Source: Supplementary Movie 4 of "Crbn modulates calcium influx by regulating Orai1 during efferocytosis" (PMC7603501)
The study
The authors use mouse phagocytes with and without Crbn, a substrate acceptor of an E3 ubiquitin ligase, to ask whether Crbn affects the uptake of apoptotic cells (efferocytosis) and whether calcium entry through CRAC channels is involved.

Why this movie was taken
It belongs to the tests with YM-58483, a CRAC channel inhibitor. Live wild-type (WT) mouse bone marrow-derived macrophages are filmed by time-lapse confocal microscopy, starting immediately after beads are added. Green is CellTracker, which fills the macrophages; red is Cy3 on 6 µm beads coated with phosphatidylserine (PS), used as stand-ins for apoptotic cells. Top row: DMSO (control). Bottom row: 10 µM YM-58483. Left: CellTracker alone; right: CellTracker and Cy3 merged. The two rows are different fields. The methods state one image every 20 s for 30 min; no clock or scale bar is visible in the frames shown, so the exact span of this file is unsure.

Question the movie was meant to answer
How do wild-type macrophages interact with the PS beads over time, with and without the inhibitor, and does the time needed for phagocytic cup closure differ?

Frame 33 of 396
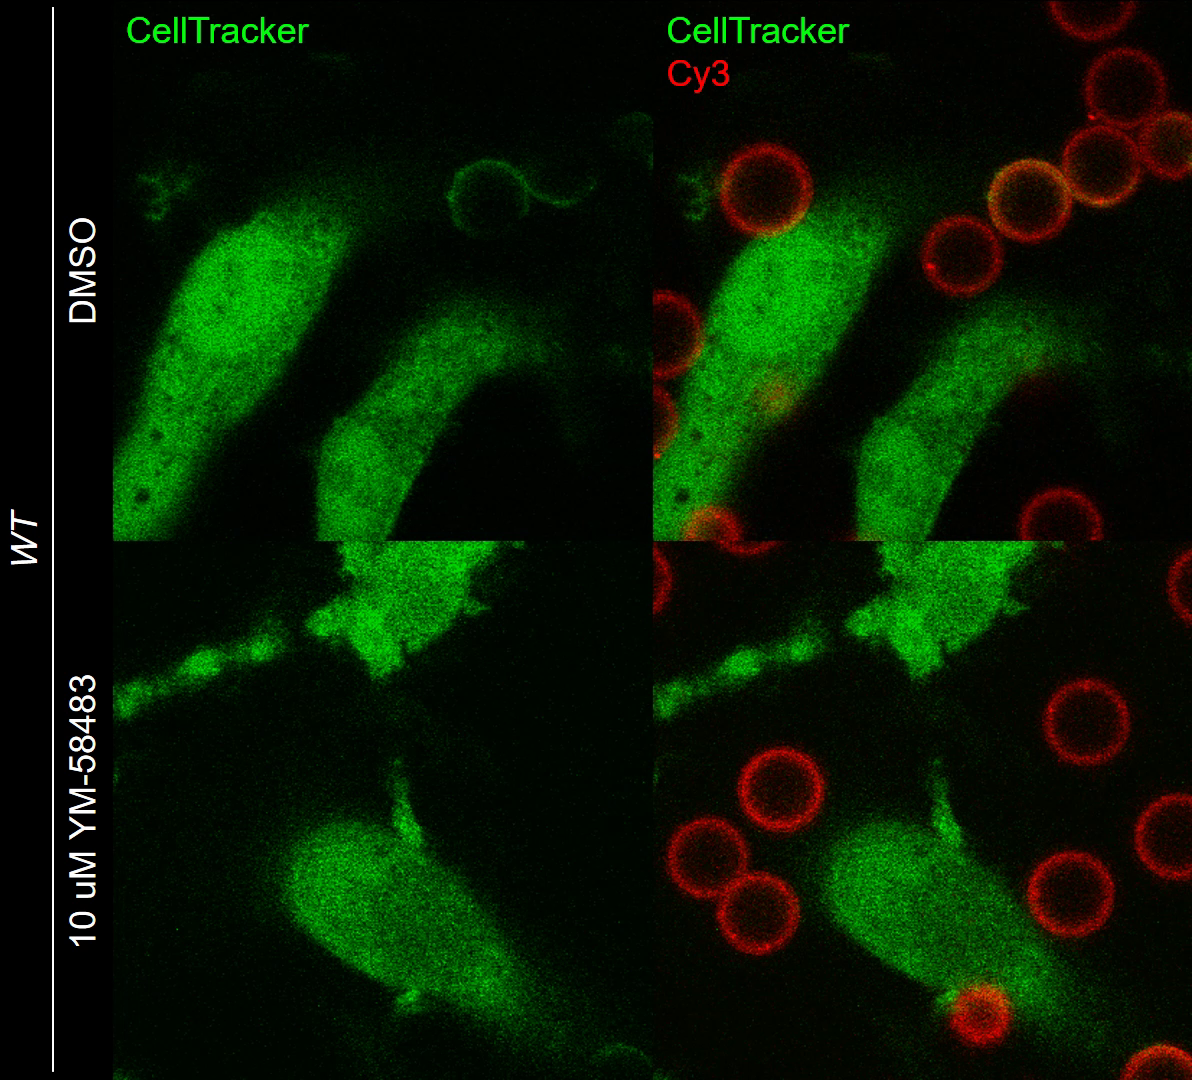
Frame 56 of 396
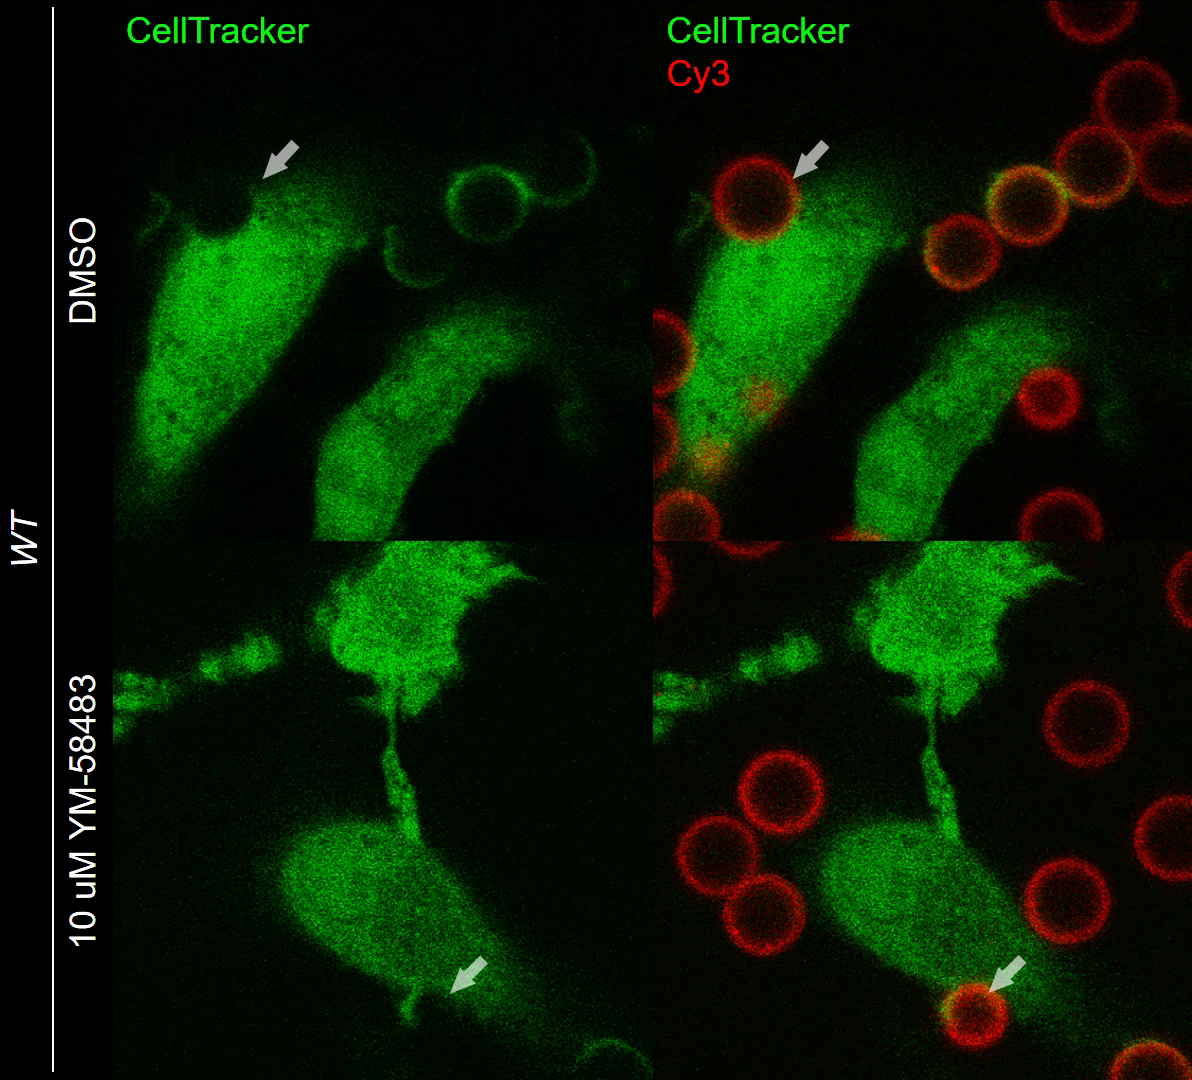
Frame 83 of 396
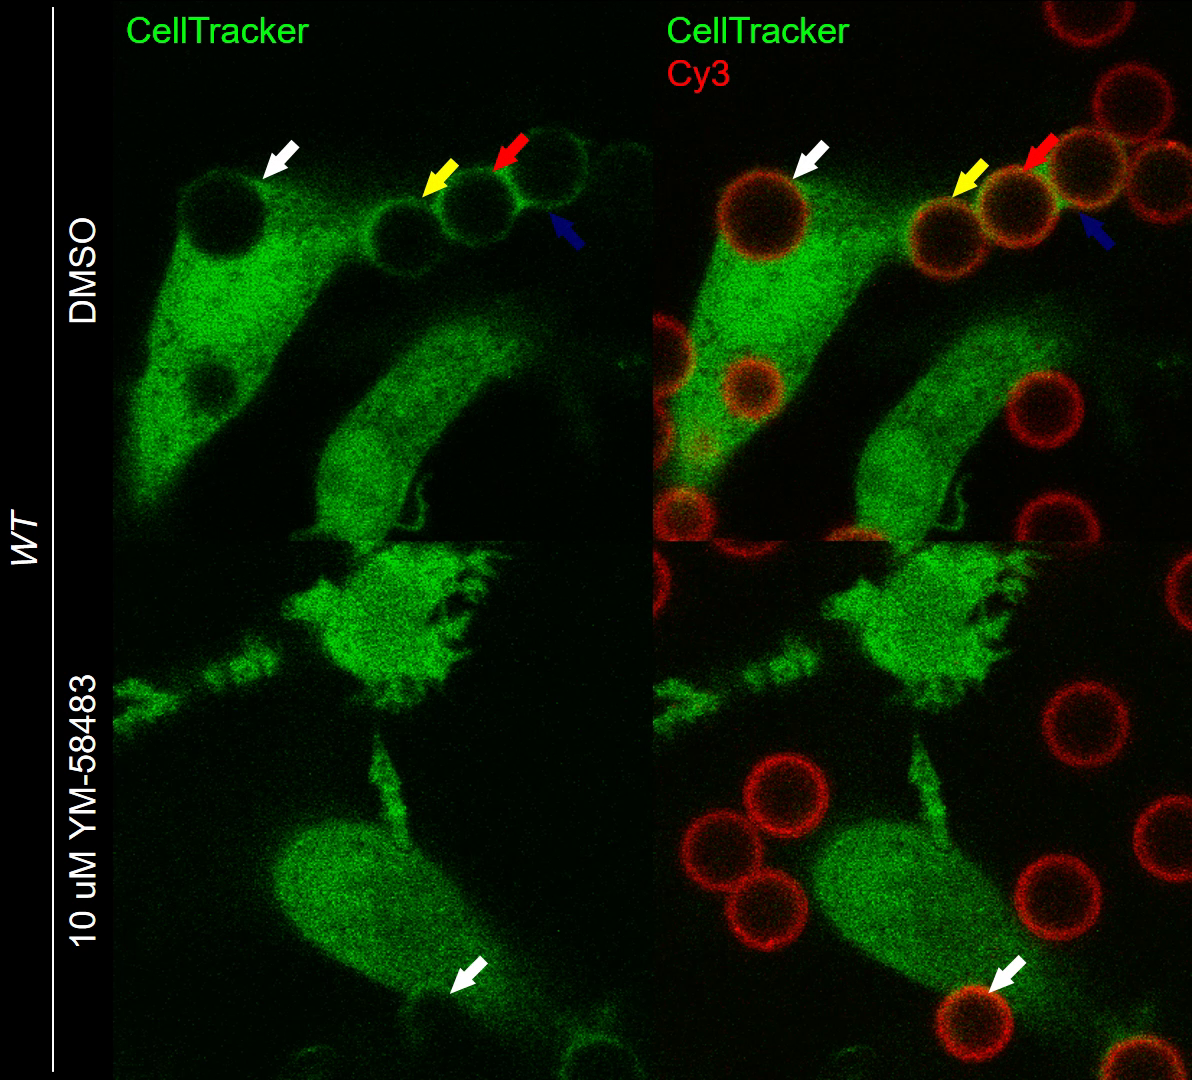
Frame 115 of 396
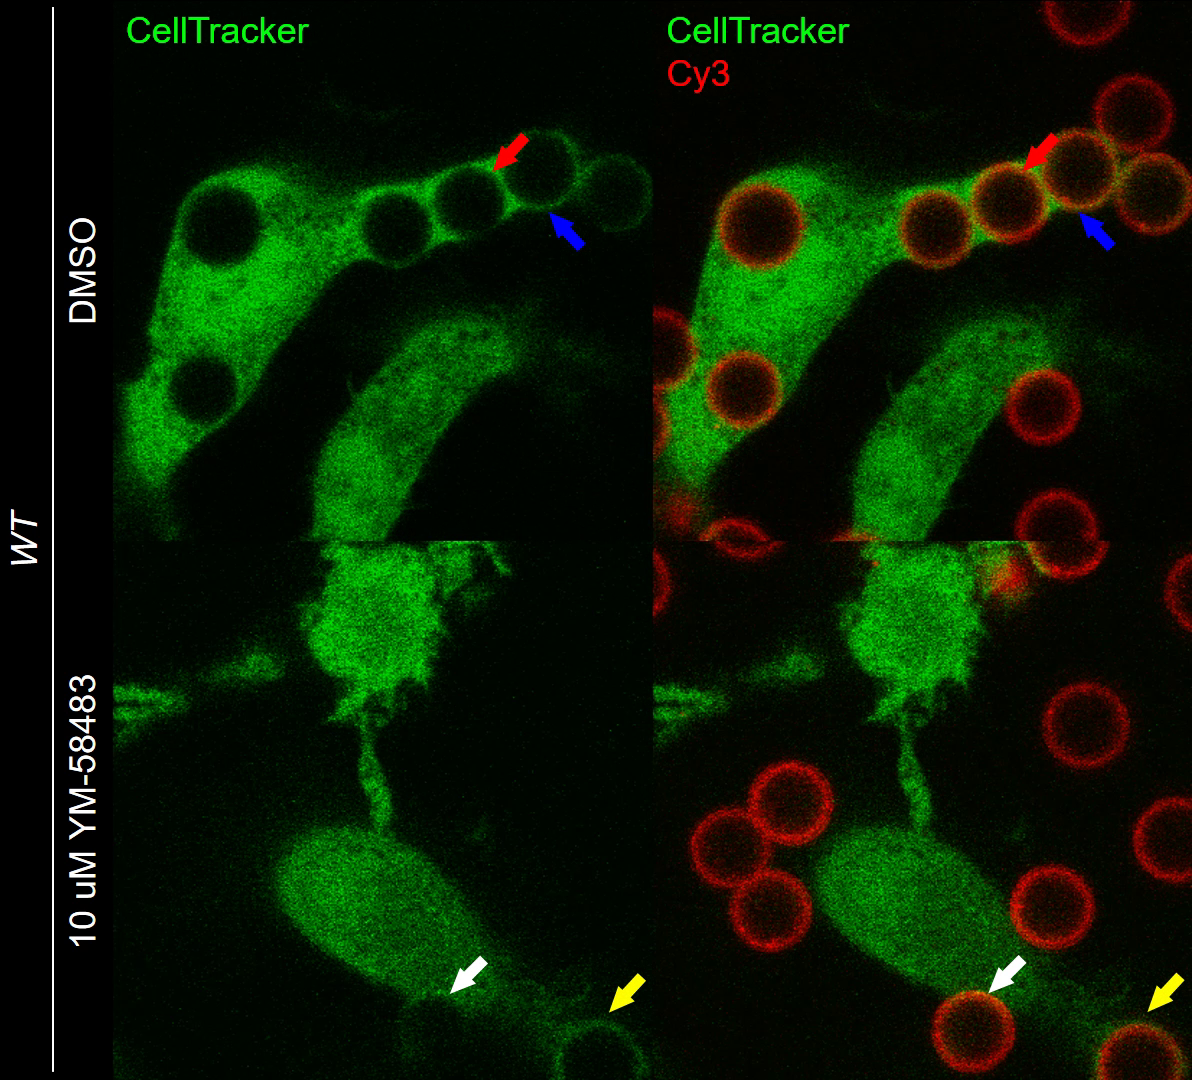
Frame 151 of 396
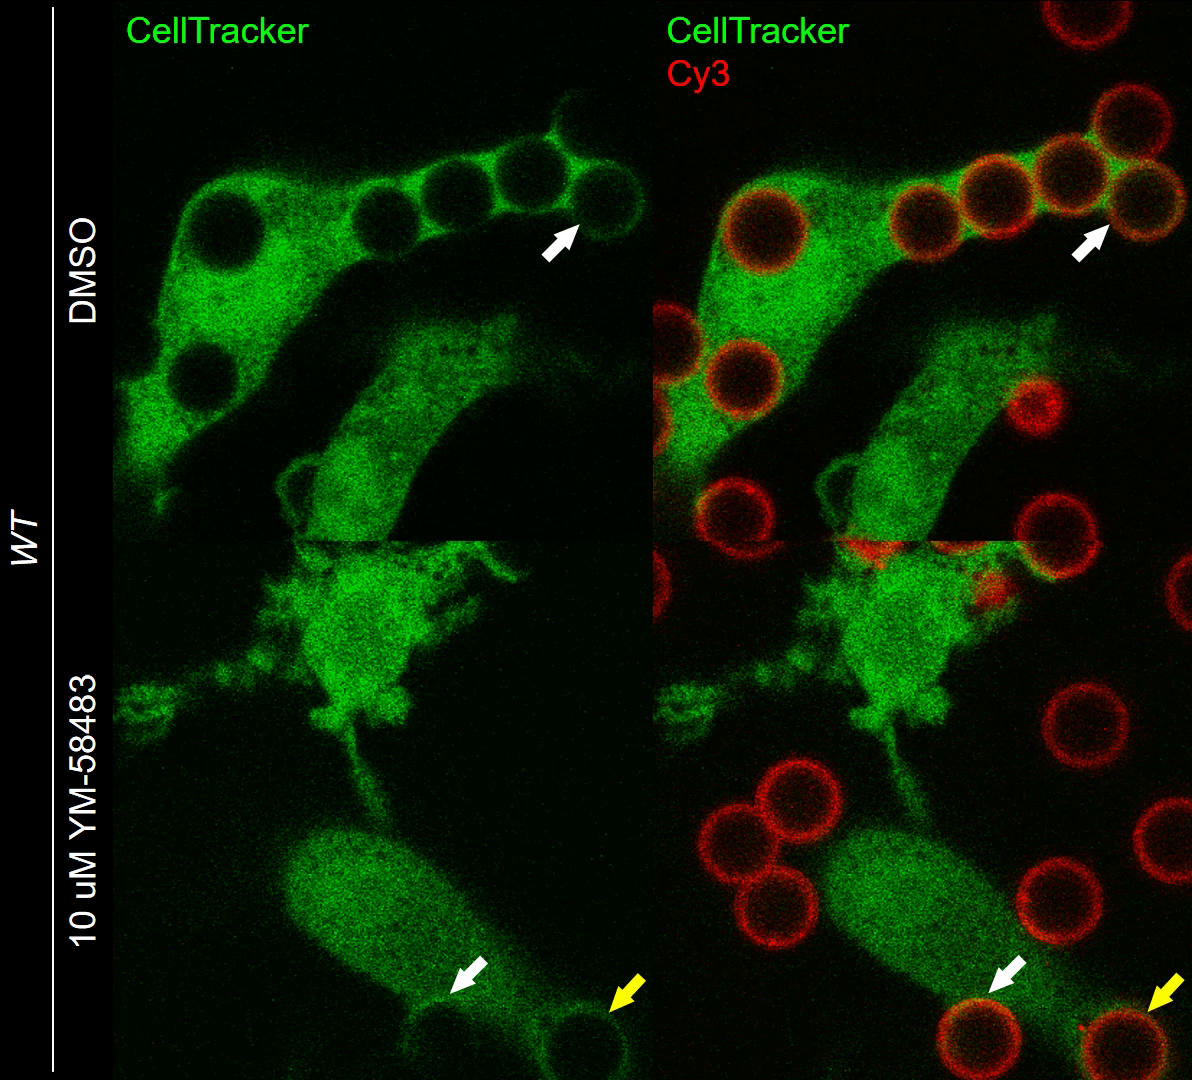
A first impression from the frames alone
Bead-to-bead feeding along a chain, followed by reeling in of the whole chain. Seen: cups appear on successive touching beads, cytoplasm then thickens back along the chain, and the gap between the front bead and the first chain bead closes by about one bead diameter. The chain ends as a row of beads inside one arm of the cell. Inference: contiguous PS surfaces guide one advancing sheet from target to target, and contraction or motors then gather the train. This would let a phagocyte clear clustered corpses without moving its body to each one.

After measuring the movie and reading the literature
Macrophage wraps beads out of order, gathers row
In one film a macrophage wrapped a row of five beads, starting with the second one out rather than the nearest, and then the cell body and the row drew together; whether wrapping passes from bead to bead where they touch is unproven, with one clear case for it and one against.

The decisive comparison, onset on touching beads against separate beads at the same distance, cannot be made on these films, and the checks that could be made are split. What follows concerns one cell and one row.

A wild-type control macrophage ends with five PS beads lined up in one arm. The file holds 87 distinct images, about 29 minutes. The cell does not work outward from the nearest bead. B, 9.4 µm from the in-plane cell body, is wrapped first, then outer neighbour C; near bead A is third and starts from the cell side, although B's green rim was closer to it. E and D, both touching C, follow. A haze joins body and B from the beginning. A sheet below focus is the likely reading but is inferred.

Does wrapping pass at contacts? Of four beads next to a wrapped bead at onset, E fits: its first green lies 4-7 degrees from its contact with C and 25-37 from the cell direction. A opposes. C and D cannot separate the two. E may simply meet the nearest cytoplasm. D and E also touched C for minutes before starting, about 2 to 6, and started after part of C's adjacent rim was covered. So touch alone did not trigger uptake.

Other movies do not rescue the idea. In Movie 2 bead b4 starts between contact and cell directions, and a second bead touches a wrapped bead for 14 minutes and is never more than a third covered. In Movie 5 one touching bead starts nearer contact, one nearer the cell, and one near-touching bead on another side, with ruffles confusing all. In the inhibitor row, beads start without touching neighbours. Clean repeats: 0 of 4 movies.

The gathering is measured. From frame 70 to 274 the front bead and A approach by 1.07 bead diameters, both ends moving, with spacing in the row nearly constant and edge beads still. Some approach precedes the bright cytoplasmic link to the body. Pulling, contraction and cell reshaping cannot be told apart; "reeling in" is untested.

Fig. 3f pictures the row and Fig. 3g times cups; the passages and supplements searched do not discuss order or gathering. The nearest paper, PMC13117700, reports serial neighbour-order uptake, waiting beads, and extension then retraction for IgG targets. I judge this a nice picture of known zippering on a bead row, with contact transfer a weak lead.

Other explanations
(1) Independent cups from a lamella below the beads, at least 35% and overlapping the best explanation, which does not exclude it. For: B and A; in the inhibitor row of this movie W and Y start with no touching tracked neighbour, and Rd gains green on several sides (outer side 2 to 29) at u64-76 while still 1.26-1.5 diameters from wrapped Y (drug-treated, cell glow present earlier). Against: E starts at the contact side.
(2) A second cell supplies distal cups, about 7%. For: bright ruffle at the right edge at u1-u6 and D lies at the edge. Against: C's arc is continuous with B's, and the arm later ends in view.
(3) Drift, under 3%: edge beads static, F and A move oppositely. Focus or height change may contribute to apparent thickening.
(4) Gathering is whole-cell reshaping or movement rather than pull on the row: not separable; F moves 3.8 µm, A 5.1 µm.

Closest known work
PMC13117700 (opened, passages), nearest: macrophages extend along IgG microneedles while moving toward them, then retract; with many IgG beads engulfment is one at a time, in one example in neighbour order, and a long-attached bead can wait. Same: serial uptake, waiting despite attachment, cell movement. Differs: beads around the cell, IgG, no touching-row analysis in the passages read. Left as new: a PS bead row wrapped from its second bead, then gathered, in one cell.
PMC11596049 (opened, passages): coupled coated and uncoated beads are engulfed together, so ligand continuity is not strictly required for IgG targets.
PMC7262594 (opened, passages): in flies, corpses often taken by several cups of one protrusion.
PMC13645013 (opened, passages): extensions spread over bacteria-laden apoptotic cells and pull bacteria off.
PMC2991294 (not opened, abstract only): zipper model.

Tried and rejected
Outward order A to E: rejected. Drift: rejected. Chain compression: under 1 µm after u15. My earlier reading of Movie 2 b4 as a clean repeat: withdrawn after measuring the cell direction. Added check on the inhibitor row and Movie 5: does not strengthen the relay; several onsets there are contaminated by cell glow or ruffles, and some tracks start when beads enter focus, so they are not used as timing. Touching versus equally distant separate beads: not testable. A bead by the second DMSO cell left focus and was dropped. Seven of ten literature searches were used, plus one on bead clusters: eight in all; none returned a touching-row transfer study.

